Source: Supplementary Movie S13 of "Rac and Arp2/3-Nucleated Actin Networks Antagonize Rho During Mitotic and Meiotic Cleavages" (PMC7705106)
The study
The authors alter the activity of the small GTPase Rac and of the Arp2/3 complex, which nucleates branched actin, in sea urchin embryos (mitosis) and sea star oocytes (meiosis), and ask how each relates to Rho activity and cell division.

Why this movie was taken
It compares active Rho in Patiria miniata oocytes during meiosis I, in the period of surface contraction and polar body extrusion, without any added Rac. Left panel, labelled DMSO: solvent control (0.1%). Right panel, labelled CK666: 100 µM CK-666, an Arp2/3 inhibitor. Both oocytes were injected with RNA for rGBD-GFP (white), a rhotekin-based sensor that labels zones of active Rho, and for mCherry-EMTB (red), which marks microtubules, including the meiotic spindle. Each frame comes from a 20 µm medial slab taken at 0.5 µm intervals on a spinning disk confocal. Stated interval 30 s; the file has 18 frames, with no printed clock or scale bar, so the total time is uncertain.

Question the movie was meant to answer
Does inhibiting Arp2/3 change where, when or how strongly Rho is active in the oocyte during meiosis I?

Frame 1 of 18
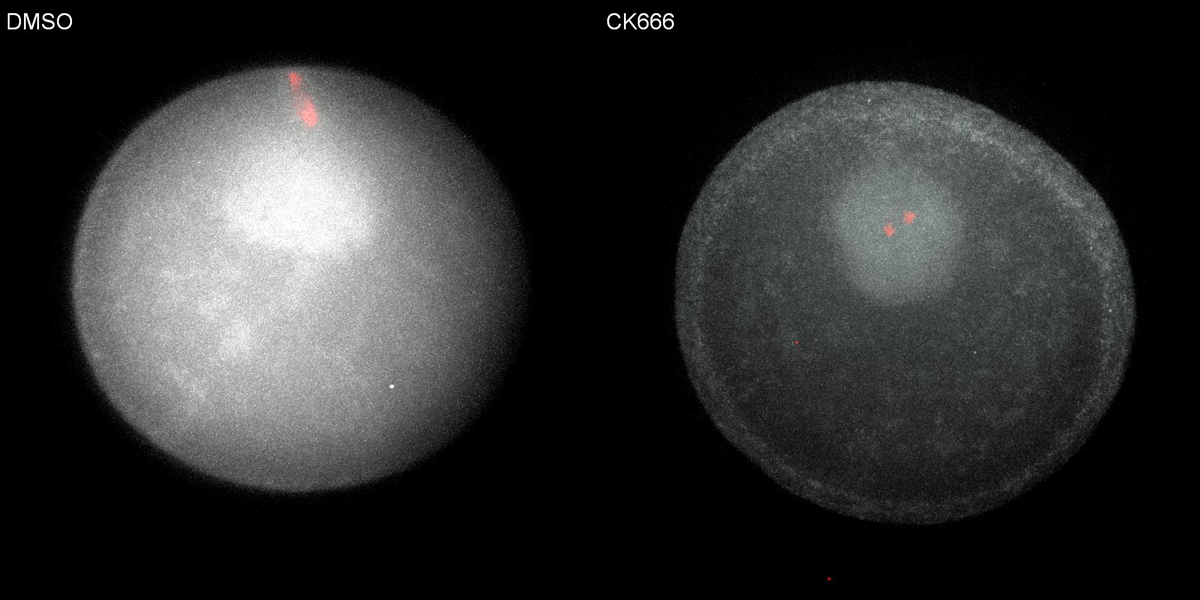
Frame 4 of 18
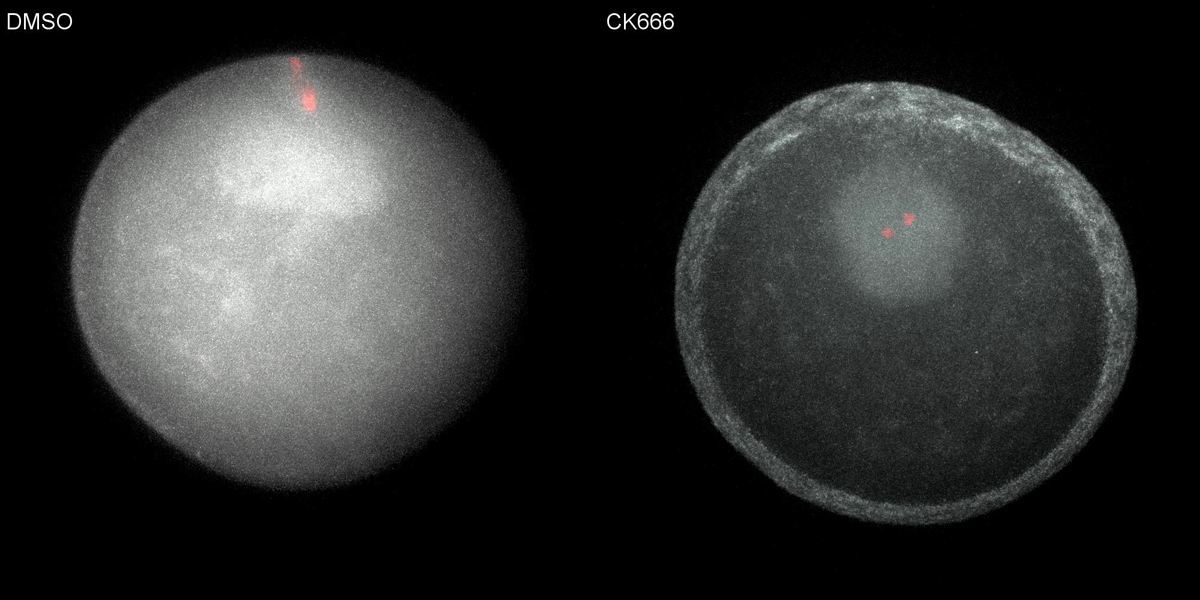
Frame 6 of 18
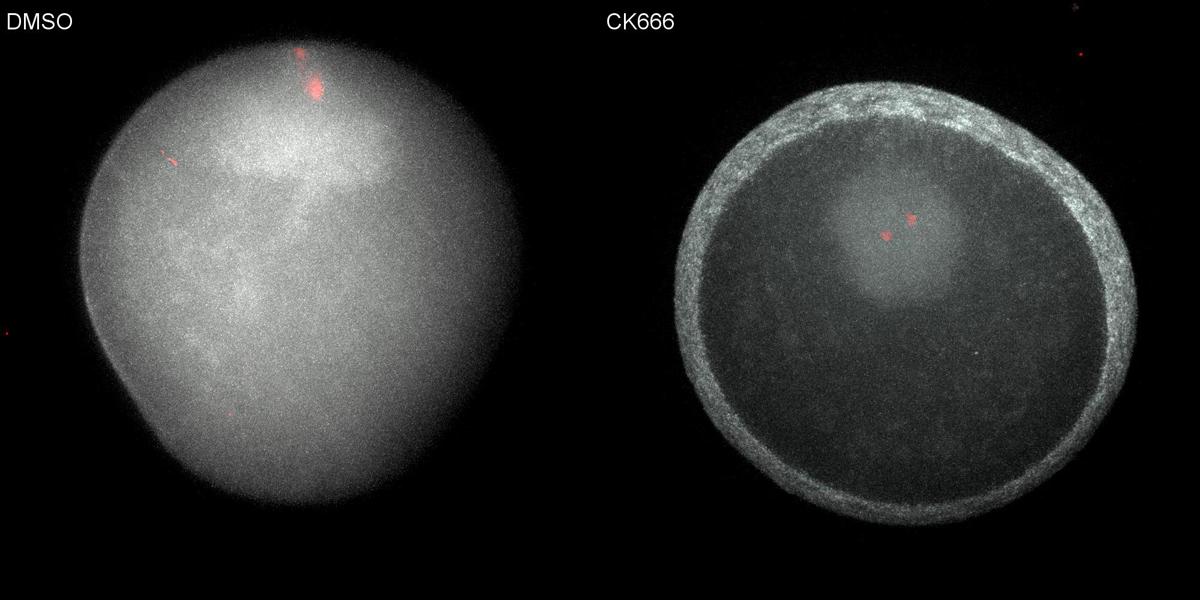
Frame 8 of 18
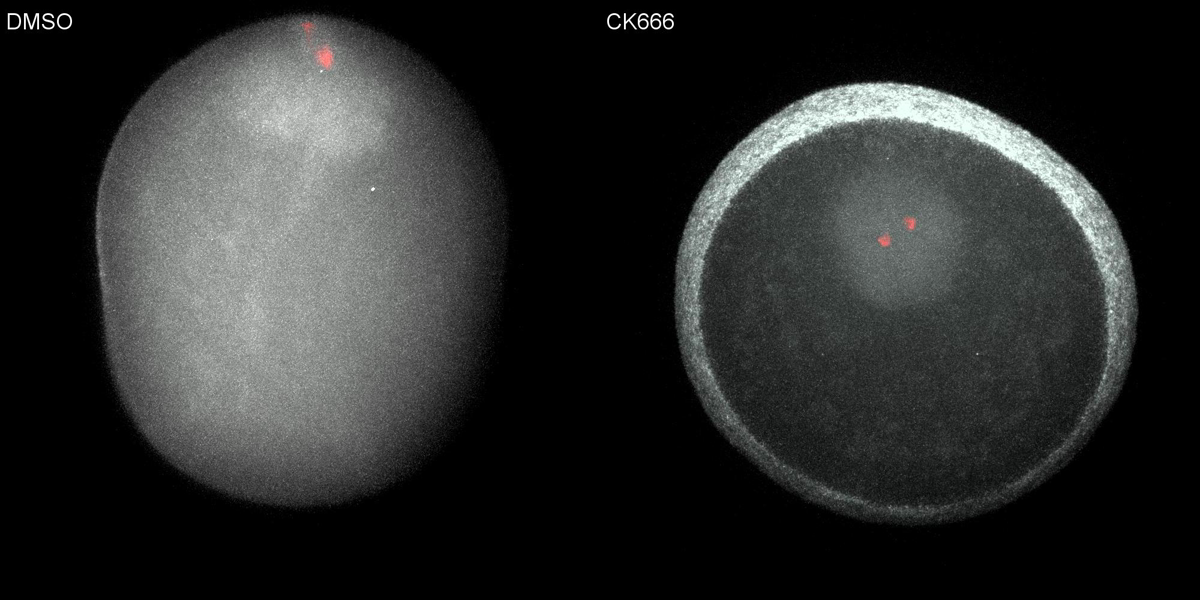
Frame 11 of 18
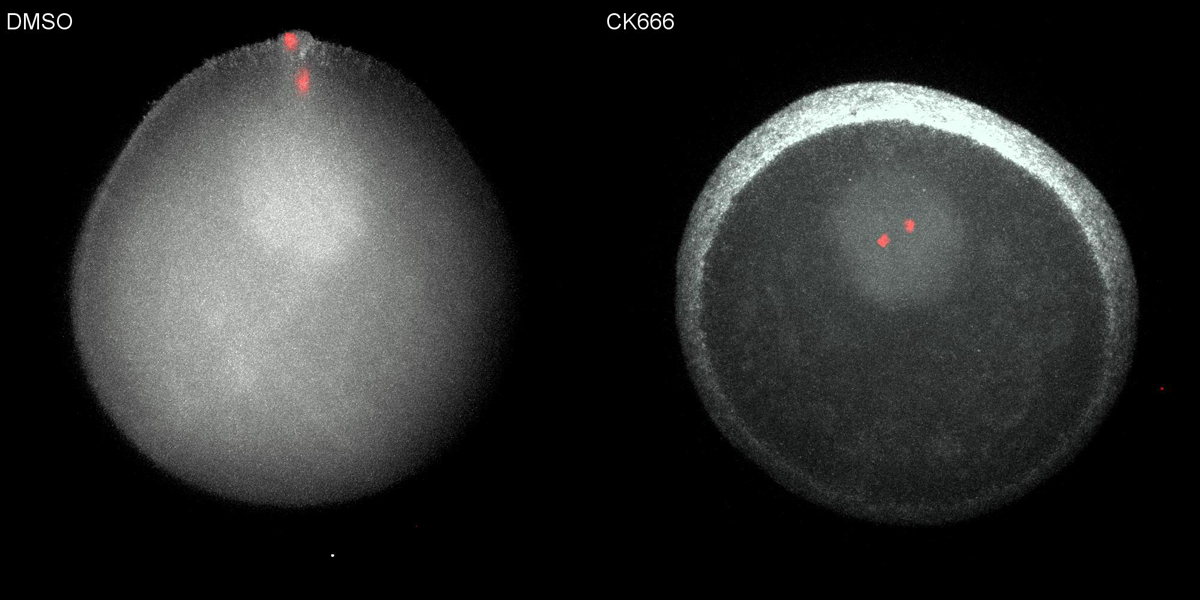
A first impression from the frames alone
A strong Rho wave crosses the cell with almost no contraction. The CK-666 rim brightens and fades from vegetal to animal, peaking as an intense animal cap at frames 8-11, yet the outline barely changes, whereas the control becomes pear-shaped, elongated and then peaked over the same frames. Rho normally drives contraction through myosin and formin-nucleated actin. Inference: CK-666 may uncouple active Rho from force, Rho active too broadly may pull evenly, or the sensor may compete with Rho effectors. Poor contraction could also delay Rho inactivation at the rear and so broaden the zone. One cell only.

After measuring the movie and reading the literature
Strong Rho wave, still outline, cause untested
In one sea star oocyte treated with an Arp2/3 blocker, a strong wave of the contraction signal Rho crossed the cell with almost no change of outline; one untreated oocyte is nearly as still during its wave and another drug-treated oocyte changes shape, so this movie cannot say whether the drug is the cause.

What cannot be tested comes first: only one oocyte with CK-666 alone and a Rho sensor is available, and no movie reports myosin, tension, jelly state or full 3D shape. The cause of the still outline is therefore open.

The observation itself is sound. In a sea star oocyte leaving meiosis I, active Rho sweeps from the vegetal to the animal pole and normally squeezes the cell. In this CK-666 oocyte the rim signal peaks at frame 5 vegetally and frame 9 at the animal cap, and mean rim doubles. While Rho is high the contour changes by 0.28-0.42%; the same code finds 8.6% in the DMSO cell. The inner edge of the band, probably a second section plane, is also still. This is the stillest of the 9 oocytes I measured.

Does CK-666 uncouple Rho from force? The evidence is mixed. Against it, the one other CK-666 oocyte with a Rho sensor, S12, elongates by up to 4.1% with a similar Rho rise, and untreated S6 changes by only 0.57-0.75% during a 1.71-fold rise. The DMSO cell in this movie is the most strongly deforming of the nine, which exaggerates the contrast. For it, none of these comparisons is clean: S12 also carries active Rac; S6 is imaged far off-centre with its pole towards the viewer, and reaches 2.0% later. S8 CK-666 flattens by 3.1%, but has no Rho sensor and loses 11% of its area, so focus drift may contribute.

My leading account, about 55% and inferred, is variation in how free each cell is to deform, plus unmatched viewing. Slab depth differs widely, the cell has a fixed flat side, and Methods mention immobilizing mesh and no jelly removal; jelly strongly restrains this wave in starfish oocytes. Section depth alone does not rank the cells, which counts against a purely geometric account.

A broad, evenly pulling zone is less likely, since S12 is broad and elongates. Lengthened Rho from failed contraction has a precedent, but there the wave lost its rear, and here the rear shuts off.

The amplified wave is the source paper's own result, seven oocytes per condition; Supplementary Figure S2 shows these same cells, and the still outline is visible there but not discussed. A Rho wave without contraction is already known in starfish oocytes under Rok inhibition (PMC5636809). What remains new is one still CK-666 oocyte. A true Arp2/3 requirement for force is about 18% likely.

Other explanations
1. CK-666 weakens the link from active Rho to force (about 25%). For: 1 of 1 oocyte with CK-666 alone and rGBD is still, and is the stillest of 9; Rho waves without contraction exist under Rok inhibition. Against: S12 elongates, with active Rac as a confound; S8 CK-666 flattens, with possible focus drift. Needs myosin, tension or shape in several matched cells; not possible here.
2. Rho active too broadly, pulling evenly (about 10%). For: zone reaches 264 degrees. Against: S12 zone is 134-224 and it elongates; control S6 reaches 212; when the S13 zone narrows to a cap, the outline still does not peak.
3. Poor contraction delays Rho shut-off and amplifies it (about 5% as the whole account; it could accompany 1). For: Rok inhibition turns the band into a front. Against: the rear shuts off here, and S12 shows amplified Rho with contraction.
4. Sensor competes with effectors (about 5%). The DMSO cell looks brighter in cytoplasm and deforms most, but display scaling is unknown.
5. Measurement failure: excluded; the same code finds the DMSO change.

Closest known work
Nearest: PMC5636809 (opened), starfish oocyte contraction wave. Same: an rGBD wave crosses with contraction blocked (Rok inhibitor Y-27632), as a front without a rear; jelly removal gives much larger deformation. Differs: no Arp2/3 inhibitor in the passages read; here the rear shuts off. Left as new: one still CK-666 oocyte with an amplified wave, cause unknown.
PMC6264906 (opened): larger deformation without jelly; 3D shape changes called relatively small; 2D confinement exaggerates area and volume changes.
PMC9206115 (opened): low latrunculin brightens and broadens Rho waves in Ect2-loaded postmeiotic starfish oocytes; no whole-cell shape readout or CK-666 in the passages read.
PMC6830327 (abstract opening only): Arp2/3 disruption lowers RhoA activity, the opposite direction.
PMC7705106 (source, opened).

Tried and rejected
Rejected: calling the drug reading 'not supported' outright, because no clean counterexample exists (S12 has active Rac, S8 lacks a Rho sensor and loses area, S6 is far off-centre). Rejected: section depth as a full account, because it does not rank the cells. Tested: two thresholds and half-maximum edges, inner contour as second plane, zone width and shape modes, matched high-signal window. Not possible: 3D shape, absolute z-depth, sensor level across cells (display scaling unknown), myosin, tension.

